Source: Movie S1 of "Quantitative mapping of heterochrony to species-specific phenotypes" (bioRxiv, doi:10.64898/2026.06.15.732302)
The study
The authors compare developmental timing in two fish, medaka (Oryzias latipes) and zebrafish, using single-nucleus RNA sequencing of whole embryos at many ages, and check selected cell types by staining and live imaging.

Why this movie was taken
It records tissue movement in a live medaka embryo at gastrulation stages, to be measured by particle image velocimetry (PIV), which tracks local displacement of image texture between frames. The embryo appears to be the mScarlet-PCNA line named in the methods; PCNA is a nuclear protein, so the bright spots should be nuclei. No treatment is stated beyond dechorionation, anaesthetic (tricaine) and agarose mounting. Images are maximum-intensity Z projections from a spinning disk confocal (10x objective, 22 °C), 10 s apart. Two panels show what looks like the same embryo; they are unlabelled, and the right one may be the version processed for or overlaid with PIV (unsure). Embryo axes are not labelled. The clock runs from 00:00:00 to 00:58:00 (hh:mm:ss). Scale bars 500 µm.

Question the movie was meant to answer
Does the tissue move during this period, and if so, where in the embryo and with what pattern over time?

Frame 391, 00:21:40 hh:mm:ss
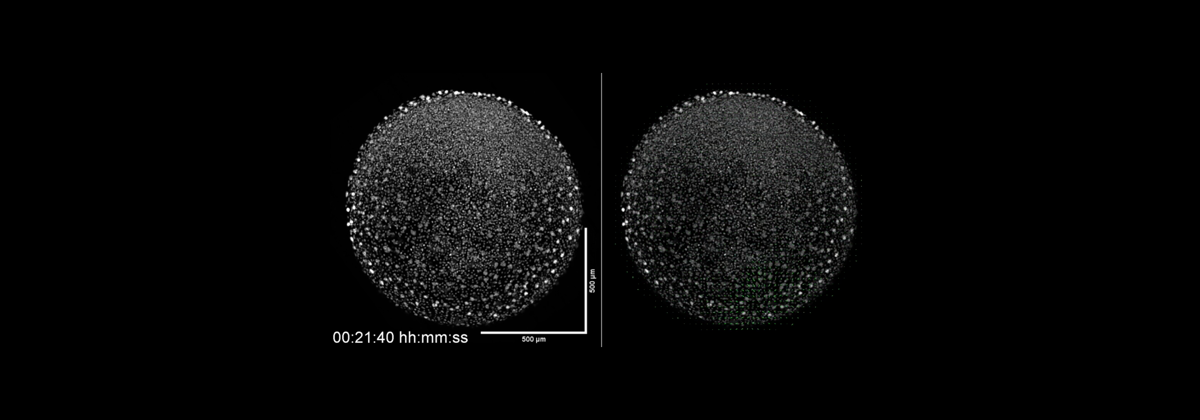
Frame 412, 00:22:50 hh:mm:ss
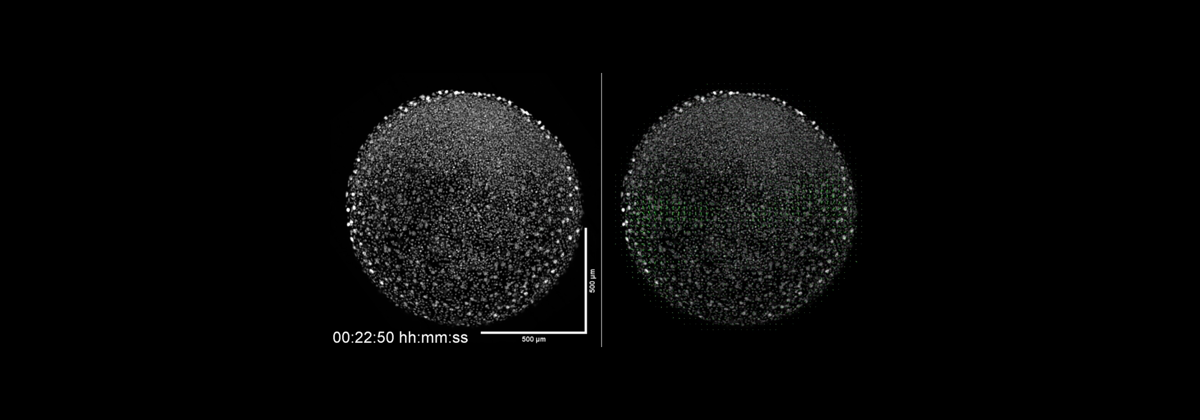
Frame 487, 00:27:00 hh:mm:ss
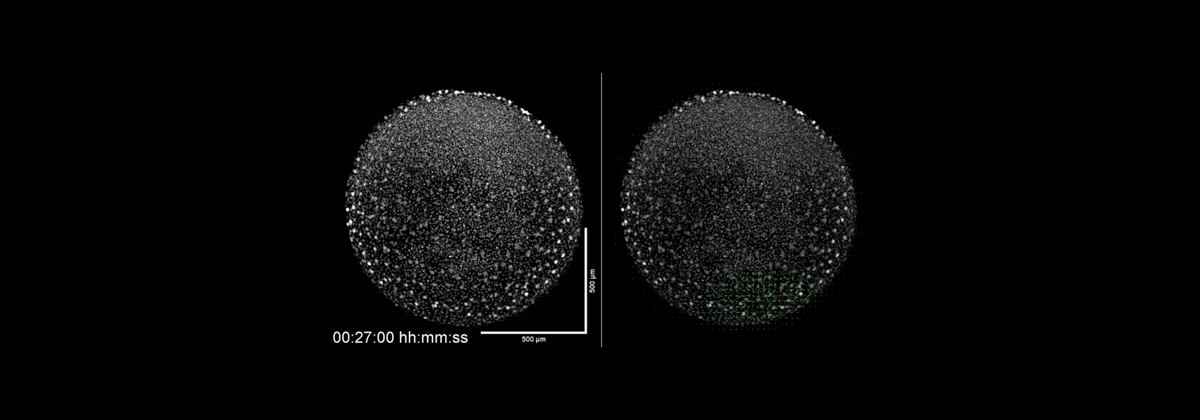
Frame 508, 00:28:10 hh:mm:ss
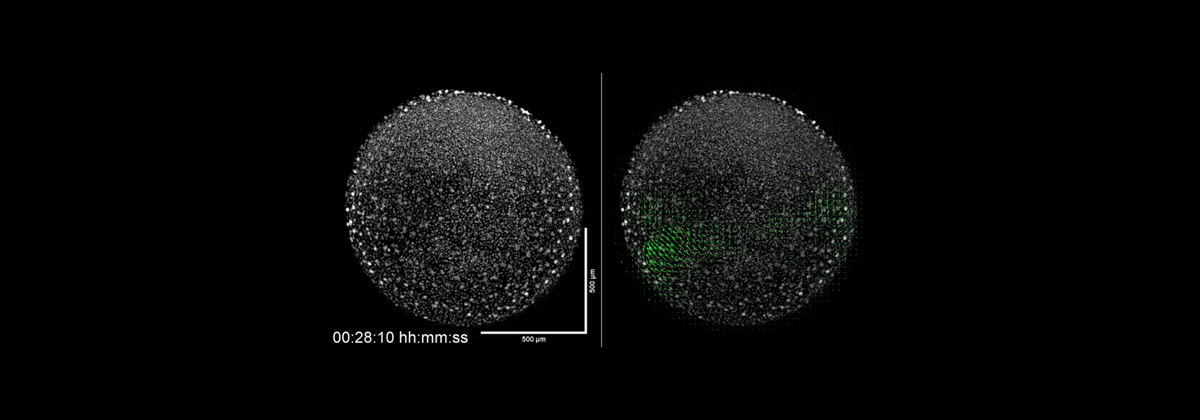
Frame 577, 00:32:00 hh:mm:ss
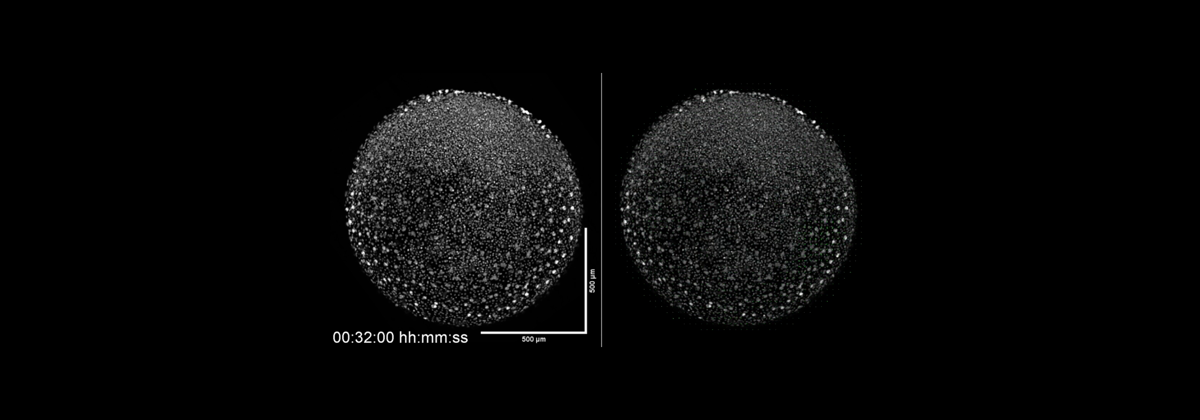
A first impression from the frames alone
The sheet switches from near-silence to repeated contraction waves within one recording. One weak wave occurs at 00:40. The visible face is then quiet for about 21 min, and eleven waves follow. Onsets are near 21:40, 27:00, 32:00, 35:50, 37:40, 40:20, 43:00, 45:50, 48:50, 52:30 and 55:50. Gaps shorten from about 5 min to about 2-3 min, then lengthen slightly to about 3.5 min. Rhythmic contraction of the medaka blastoderm surface is known from earlier work, so the waves themselves are not new. The unusual part is catching the switch-on and the settling of the interval. Inference: the tissue may cross an excitability or coupling threshold during gastrulation. Delayed recovery from mounting, anaesthetic or temperature change could give the same sequence.

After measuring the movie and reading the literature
First contraction waves in a medaka embryo
In one medaka fish embryo, a weak first contraction wave was followed by about 20 minutes of stillness and then by eleven more waves; the first four of the twelve began on the right of the view and none of the later eight clearly did, but what starts the rhythm was not tested.

The tests that would decide the cause could not be run: there is one embryo, one visible face, no calcium signal, and no other movie of this stage. What follows is what was seen, then what is inferred.

During gastrulation the ventral surface layer of the medaka embryo contracts in travelling waves. This movie appears to catch the start. The first reader reported one weak wave, a long silence, and then a train of waves. I confirm all twelve of the twelve waves, measuring motion in the panel without arrows. The clock is continuous and imposed shifts were recovered accurately. Intervals are 21.1, 5.3, 5.1, 3.7, 1.8, 2.5, 2.8, 2.8, 3.1, 3.6 and 3.5 min. The first wave is weaker and moves 36% of the disc, against 52-72% in the other eleven. In the silence, a repeat of the first wave at 5% strength would have been seen and was not; only tiny weak patches could have been missed. Waves confined to the hidden face remain possible.

The proposed mechanism, a threshold in excitability or coupling, is untested. The first wave weakens the pure coupling version, because the tissue can already carry a wave of some size. Rare triggering fits better, though part of that motion may be passive.

Mapping which side moves first added a narrower finding. The right leads in 4 of 4 early waves. The left leads in 6 of 8 later ones; two are unresolved, and none clearly starts on the right. The change coincides with the shortest interval. Several measurements speak against making it the cause. Intervals were already falling beforehand, and they later return almost to the earlier value. Waves 6 and 7 begin nearly level. Onset motion in five of the later waves is centred near the midline. Most leads are shorter than one frame. I therefore give the handover a probability of 0.2.

The main rival is handling. Embryos were raised at 26 C and imaged at 22 C in tricaine and agarose. The first wave falls within a minute of the start, so it may have been provoked. Time since mounting is not reported.

The paper already calls these the embryo's first 12 contractions and places them at stage 14. Its motion figure collapses time, and Fig. S2 has no motion trace. The nearest other paper opened shows frog embryos gaining epithelial excitability, but only to wounds. The older stellate-layer papers were not available and may hold part of this.

The result is real, modest, and mostly the expected birth of a known rhythm.

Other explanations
1. Recovery from mounting, tricaine or the fall from 26 C rearing to 22 C imaging. For: both are documented, and wave 1 falls in the first minute, as a handling- or light-triggered wave would. Against: tricaine stays on throughout, and embryonic zebrafish heart is little affected at normal dose (other tissue and species). Time since mounting is not given. Not testable here. About 0.3.
2. Waves on the hidden face during the gap. For: one face imaged. Against: no visible trace above about 5% of wave 1, while each of the later eleven waves moves over half the disc. About 0.1.
3. Change of leading side unrelated to the interval, or chance wandering of one source. For: one switch, one embryo, found after looking; intervals were already falling (5.1 to 3.7) before wave 5 and late left-led intervals (3.6, 3.5) return almost to 3.7; waves 6 and 7 start almost level and waves 7 and 11 are unresolved; motion at onset of waves 6-9 and 11 is centred near the midline, and in the authors' panel slightly right of it (10 to 65 um). Against: with 4 right-first and 6 left-first resolved waves, all four right-first coming first has probability 1/210 under random order, which wrongly assumes independent waves. This rival is about as likely as not, 0.5.
4. Embryo rolling under the lens. Dorsal texture drifts about 1 um/min upward and under 0.5 um/min sideways, with no jump before wave 5. About 0.03.
5. Imaging or editing artefact (repeated frames, bleaching, focus): excluded by checks. Under 0.02.

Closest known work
Nearest opened: the source preprint 10.64898/2026.06.15.732302 (passages): same movie, same twelve contractions, ventral origin and stage. Left as new relative to it: the interval sequence, the visible silence with a detection limit, the small first wave, and the change of leading side.
PMC10918254 (opened by passages): Xenopus embryos gain epithelial excitability around mid-to-late blastula, so wounds send calcium and actin waves across the embryo. Same: an embryonic epithelium becomes able to carry tissue-wide waves at a given stage. Differs: frog, wound-evoked, no start of a spontaneous rhythm.
PMC12076165 (opened by passages): uterine model where spatial spread of coupling sets wave initiation and direction without a distinct pacemaker. Differs: adult tissue, theory.
PMC4121177 (opened by passages): tricaine at normal dose has little effect on embryonic zebrafish cardiac contractility.
PMC6405165 (opened): medaka anaesthesia paper; word search found no mention of these contractions. PMC5251937 (opened): only cites Gilland et al. 1999 on rhythmic calcium waves in zebrafish gastrulation.
NOT read, seen only as references and not found in ten searches: Cope et al. 1990, Simon & Cooper 1995, Webb, Fluck & Miller 2011. These are the direct prior work and may already describe onset, intervals or shifting origins.

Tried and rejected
Precursor waves in the quiet gap: none above a 5% wave-1 template; local patches no larger than 0.92 um/10 s, with sensitivity checked by injected contractions. Repeated frames, bleaching, size or focus change: none that could explain the gap. Rolling or sideways drift before wave 5: too small. 'Larger wave after longer rest': not supported, since the largest waves (5-7) follow short intervals and wave 2, after 21 min, is ordinary. 'Left leads in all later waves': rejected by my own bootstrap, 6 of 8 only. My first submission said the left led in 7 of 8; the block bootstrap narrows that. Front speed from the central column was about 320-540 um/min for most waves but unstable for waves 4 and 8, so not used. The first clock check used the wrong strip and was redone. One heartbeat-onset paper id was wrong and one paper was not open; neither is used.

